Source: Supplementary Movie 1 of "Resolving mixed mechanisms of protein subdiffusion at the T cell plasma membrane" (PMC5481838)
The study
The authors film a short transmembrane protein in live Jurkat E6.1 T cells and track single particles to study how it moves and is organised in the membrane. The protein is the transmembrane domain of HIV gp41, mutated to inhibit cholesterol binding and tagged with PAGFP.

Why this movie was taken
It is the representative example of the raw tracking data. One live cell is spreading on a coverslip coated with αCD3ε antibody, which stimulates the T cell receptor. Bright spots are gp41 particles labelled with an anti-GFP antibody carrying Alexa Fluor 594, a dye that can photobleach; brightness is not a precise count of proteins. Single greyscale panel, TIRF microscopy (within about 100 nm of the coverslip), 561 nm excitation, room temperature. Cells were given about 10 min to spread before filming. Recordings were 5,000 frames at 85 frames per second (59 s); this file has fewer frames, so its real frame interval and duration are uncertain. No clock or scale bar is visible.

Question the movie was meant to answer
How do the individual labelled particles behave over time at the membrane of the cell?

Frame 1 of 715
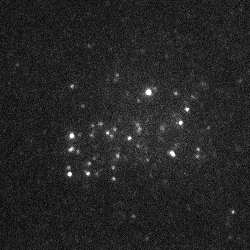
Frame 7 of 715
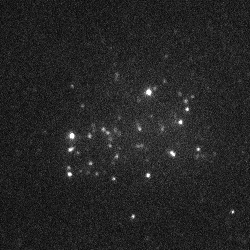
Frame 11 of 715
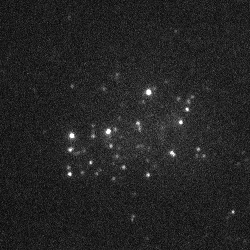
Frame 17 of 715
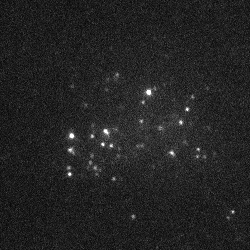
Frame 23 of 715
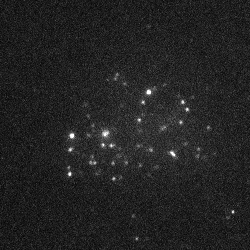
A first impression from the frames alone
One central membrane site seems to be occupied in three well separated episodes. Seen: the bright central particle of frame 1 soon disappears. A bright particle then stands within roughly one spot width of that place from about frame 123 to 286. In frames 592-694 the bright member of the late pair stands there again, moving by up to about a spot width. The notes treat these as three separate stories. Inference: the place may be favoured, for example a corral, a membrane pocket or a receptor held by the coverslip antibody, with particles arriving and leaving. A long dark state of one multi-dye complex is the main rival, although the late occupant moves more than the middle one. Three coincidences at one place are suggestive, but chance in a central region crowded with spots is not excluded.

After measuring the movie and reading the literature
Repeat visits to one membrane site dissolve
Labelled particles do appear near the middle of this one T cell at several separate times, but precise positions show a passer-by, a motionless spot and a roaming particle at neighbouring places, and the visits are not clearly more than chance would give.

What counts against a favoured site comes first: with fragments of one late particle merged and local density matched, visits besides the fixed spot are 1, 1 and 2 at radii 1, 1.5 and 2 px, against 0.46, 0.69 and 1.0 by chance (P 0.42, 0.57, 0.23). Only 2.5 px gives P 0.043, uncorrected for a site chosen after viewing. A second site or cell could not be used as replication: there is one movie.

The first reader saw bright particles at one central place in three episodes. I localised spots in all 358 decoded frames. Particles are there at those times, but they behave differently. The frame 1 particle moves 2.2 px by frame 3 and is gone by frame 5. The middle one flickers 1.7 px away in frame 123, is then fixed within 0.13/0.20 px from 131 to 281, and dims away. No track leads to it. The late one, frames 589-699, roams an arc about 5 px long. A fourth, unreported visit in 405-423 lies near that arc.

The reader's own refutation asked whether centroids differ by more than error plus jitter. The late mean is 1.6 px from the fixed point and 4% of its 49 localisations lie within 0.6 px, well beyond localisation error; its roaming range does come close, so a shared region of about 0.8 um remains possible. Fixed spots outside the footprint mask that relight return within 0.04-0.29 px, 16 of 16 non-independent pairs; drift is at most about 0.2 px.

Results on the other side: time-matched random points reach the site's count only 3-4% of the time; the early and 405-423 positions fit the later arc with P 0.007-0.058 depending on jitter; and over this cell mobile tracks co-locate with later ones more than jittered copies, 40 against 23 within 2 px. Trapping, relighting and patchiness are not separated.

I favour chance proximity of a passer-by, an immobile particle and a roamer, about 65%, with a loose corral at 25%. That the fixed one is stuck to glass is inference from similar fixed spots elsewhere.

All eight figures were opened. Fig. 1b appears to be this cell and shows a multi-trajectory patch at the matching position, one of many, without time; no figure plots revisits. Recurrent hotspots are already known with better statistics (PMC10250379). Nothing established here is new.

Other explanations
A. A sub-micrometre region (corral, pocket, fold) that loosely holds successive particles, about 25%. For: the 405-423 and frame 1-3 positions lie near the arc used later, mean nearest distance 0.37 and 0.29 px, P 0.058 and 0.031 with 4 px jitter, 0.013 and 0.007 with 8 px; r=2.5 px gives P 0.043; tracks over the whole cell co-locate with later ones more than jittered copies (mobile, within 1/2/3 px: 13/40/80 against 6.2/23.0/51.3; all tracks 77/133/189 against 12.3/48.5/106.6). Against: chosen afterwards; 6 and 2 points; slow particles relighting and large-scale patchiness are not separated. 
B. One multi-dye complex in a long dark state for episodes 2 and 3, about 5%. For: relighting is common. Against: relit fixed spots return within 0.29 px outside the mask, while this would return displaced and mobile; a complex that came loose is not excluded. More plausible for 405-423 with 589-699. 
C. A receptor or antibody trap at exactly one point, about 5%. Against: episode 1, 405-423 and 96% of episode 3 localisations are not at it. TCR and actin are not imaged. 
D. Drift, or repeated frames: excluded by checks.

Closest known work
Nearest: PMC10250379 (opened in passages), NASTIC: separates trajectory clusters in space and time and reports hotspots where syntaxin1a is repeatedly recruited to the same membrane region (8 hotspots of 18 clusters among 105). Same question; it has several trajectories per cluster, this site has a handful of visits of different kinds. Nothing is left as new here beyond an unproven shared arc. PMC5481838 (source, opened): same cell plotted without time. PMC7060040 (opened in passages): KRas immobile state in ~70 nm domains nested in ~200 nm domains; similar fixed-next-to-mobile picture, different protein, far more tracks. PMC5500227 (opened in passages): actin compartments transiently confine channels, with actin imaged. PMC9320997 (opened in passages): heat maps of confinement hotspots. PMC4439177 and PMC7536177 (abstracts only): dye switching and multi-dye labels give repeated localisations.

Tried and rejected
First localisation run gave no output, replaced by Gaussian-weighted centroids; its anchor coordinates were wrong, corrected in a check. Drift and repeated frames rejected. Walk-in of the episode 2 occupant looked for, not found. Relighting of one fixed complex disfavoured for episodes 2 and 3. Site excess tested four ways: random points and anchors, path jitter, time-matched random points, density-matched jitter with fragments merged. Not possible: single-dye label, labelled TCR or actin, a second cell, registered full-rate data.

